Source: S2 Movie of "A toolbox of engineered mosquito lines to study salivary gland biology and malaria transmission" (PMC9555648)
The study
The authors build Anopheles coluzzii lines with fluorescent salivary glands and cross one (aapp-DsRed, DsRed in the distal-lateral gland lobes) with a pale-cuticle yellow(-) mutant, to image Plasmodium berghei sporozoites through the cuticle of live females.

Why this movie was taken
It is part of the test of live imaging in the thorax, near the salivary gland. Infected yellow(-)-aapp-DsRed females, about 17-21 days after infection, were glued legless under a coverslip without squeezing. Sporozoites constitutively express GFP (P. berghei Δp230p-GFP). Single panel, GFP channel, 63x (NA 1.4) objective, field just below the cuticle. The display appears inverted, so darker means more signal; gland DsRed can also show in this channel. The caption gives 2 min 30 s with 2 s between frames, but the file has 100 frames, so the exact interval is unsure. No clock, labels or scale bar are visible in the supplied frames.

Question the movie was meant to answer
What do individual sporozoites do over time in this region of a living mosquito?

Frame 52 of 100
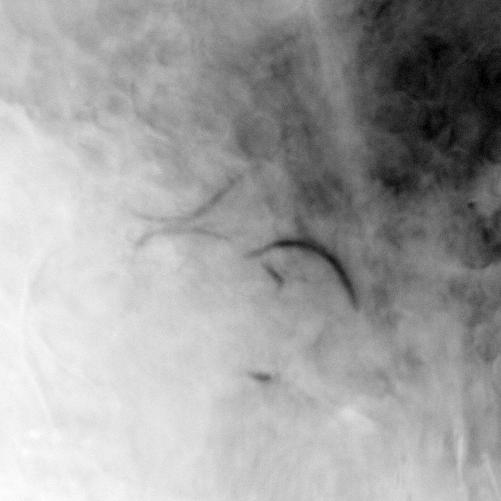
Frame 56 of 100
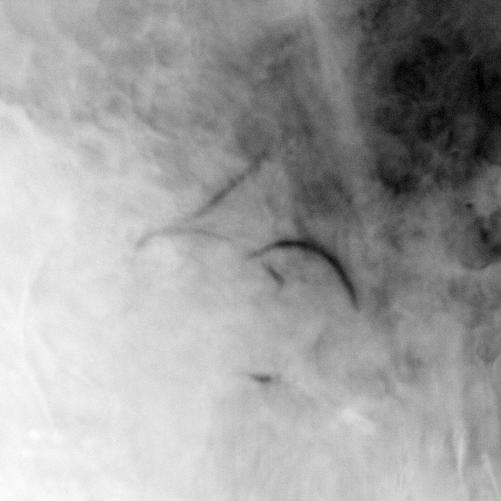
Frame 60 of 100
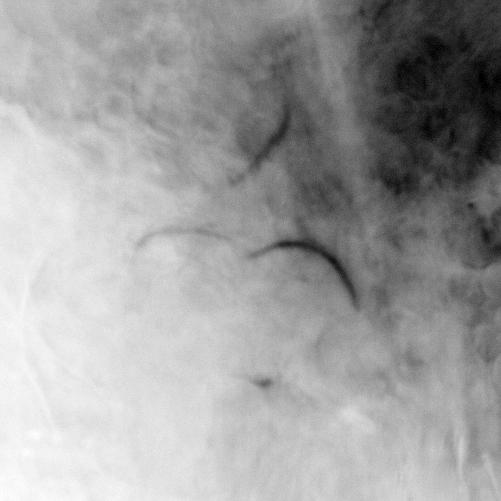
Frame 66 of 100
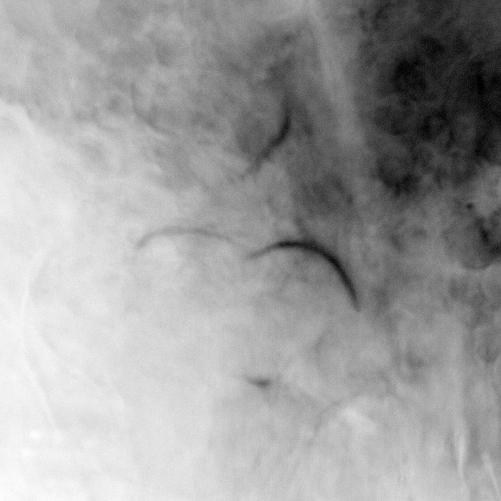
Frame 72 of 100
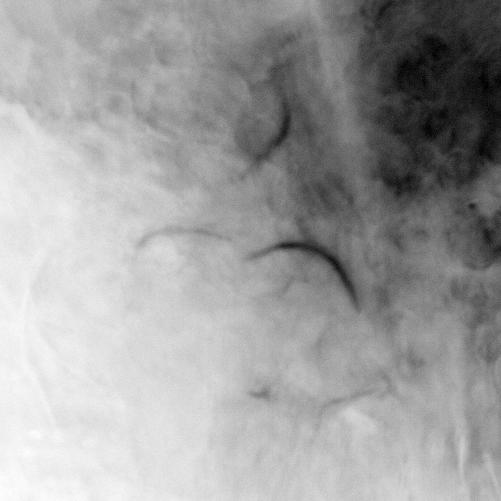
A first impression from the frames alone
A freely gliding sporozoite meets a rounded host structure, wraps along its rim and stops there. The frames show a one-way run that ends with the concave side of the parasite against the rounded profile, where it stays for about 40 frames. Its turn keeps the same handedness as its own arc before departure. Established in vitro work shows that curved sporozoites can be retained around obstacles whose curvature suits theirs. The inference is that small round host cells or droplets in the thorax could trap parasites in the same way. A more speculative reading is recognition or capture by a host cell such as a haemocyte. The structure is only roughly 0.4 of a parasite length across, which seems small for a whole haemocyte, so its identity matters.

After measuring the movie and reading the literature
Malaria parasite glides once, then parks again
Inside a living mosquito, one malaria parasite that had sat still for about 100 seconds slid roughly one body length in about 20 seconds and stopped beside a faint round profile, which it follows along only part of its length; one such event cannot show that the profile stopped it.

Three tests that trapping would need cannot be done: contact in depth, identity of the round profile, and retention over many encounters. There is 1 event in 1 of 4 trackable sporozoites, and the single other movie offers no encounter.

The glide is real. The upper member of a pair of faint arcs is motionless for about 50 frames, slides along its own axis in frames 51-62, and then holds its place to frame 100. With about 2 s per frame and 0.1 um per pixel, both inferred from Fig 8B, it moves roughly 10 um in 20 s. Neighbours and tissue shift only a few pixels, so flow or body movement is unlikely. It turns the same way before and after, straightening in between. After the stop its rear stays within about 5 px and change does not exceed background.

Wrapping along the rim is not supported. The fitted disc has a radius of 12-18 px; the parasite's front curves at 39 px and leaves the rim by up to 34 px, although its middle half lies near it. The front follows an older brightness border, but so do 17% of shifted placements. The disc is also not distinctive: a field-wide detector returned 156 circles, with this one about twentieth.

Nor is the pause distinctive. Three of the 4 sporozoites were still for long spells away from this disc: the runner before leaving, the lower arc throughout, and the bright arc in two positions. This comparison has limits. The fourth sporozoite keeps moving, and the circle detector could not show that the other resting sites lack round profiles.

Some evidence favours guidance: the concave side faces the profile, the final front is tighter than the resting arc (39 against 61 px), and it lies on a border. Tilt in depth could do the same; contrast rises on arrival. Small haemocytes exist, so size does not exclude one, but nothing identifies it.

The paper prints the event. Fig 8B arrows this sporozoite before and after the run as 'active movement', and the text stresses patch gliding. S9 and Fig 7 add nothing on the profile. The nearest published idea is circling round pillars, then curvature matching to skin capillaries.

Seen: run, halt, same turn. Untested: why it left and why it stopped. Ordinary stop-and-go gliding is the best reading, about 70%; a tissue seam is the main rival, about 17%.

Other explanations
1. Guidance or confinement by a tissue seam (edge of the dark band, or of adjoining pale and dark profiles): for, front on a pre-existing border, straightening then tighter bend; against, 17% of placements are as good. About 17%. 
2. Trapping by the small round profile through matched curvature: for, concave side faces it and it stays at least 38 frames to the end; against, disc radius 12-18 px against 39 px, partial contact, pauses elsewhere in 3 of 4 sporozoites. About 7%. 
3. Recognition or capture by a haemocyte: for, haemocytes of 5 um or less are described, so size alone does not exclude one; against, no marker, no engulfment seen. About 2%. 
4. Passive displacement by flow or tissue movement: against, neighbours and disc drift a few pixels while this parasite moves tens of pixels along its own axis. About 3%. 
5. Splice or display artefact: about 1%; no frame break accompanies the run. 
Common drift of disc and parasite after the stop (within about 1 px) does not show contact, because surrounding texture drifts too.

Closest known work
PMC9555648 (source; passages and Figs 7, 8, S9 opened): same event displayed as active movement; silent on the round profile. 
PMC3116815 (passages opened), nearest for the idea: sporozoites circle round 10 um pillars (about 60% circling at 6-7 um spacing, about 50% on glass) and are deflected by obstacles. Same: curved motion shaped by obstacles. Differs: in vitro and mouse skin, larger obstacles, circling rather than stopping. 
PMC4594146 (passages opened): near dermal capillaries tracks slow, are confined and match capillary curvature. Differs: mouse skin. 
PMC5262382 (passages opened): haemolymph sporozoites glide in vitro (10-20%), with floating, attached and patch-gliding classes. Differs: not in a living thorax. 
PMC3660217 (passages opened): haemocyte sizes only. 
Left as new: one unexplained stop beside an unidentified profile, which is not established as an association.

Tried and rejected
Texture registration gave about 5 px slow drift, so steadiness was rechecked after aligning to the disc and by template matching. Apparent front steps near f67, 82 and 92 were not reproduced after alignment (rear fixed, faint tip varying 104-118 px). Border alignment against shifted placements: not significant. Field-wide circle detection as a control for other resting sites: too unspecific to use, so the earlier statement that other pauses had no round profile is withdrawn to 'away from this disc'. Common-drift depth test: not decisive.

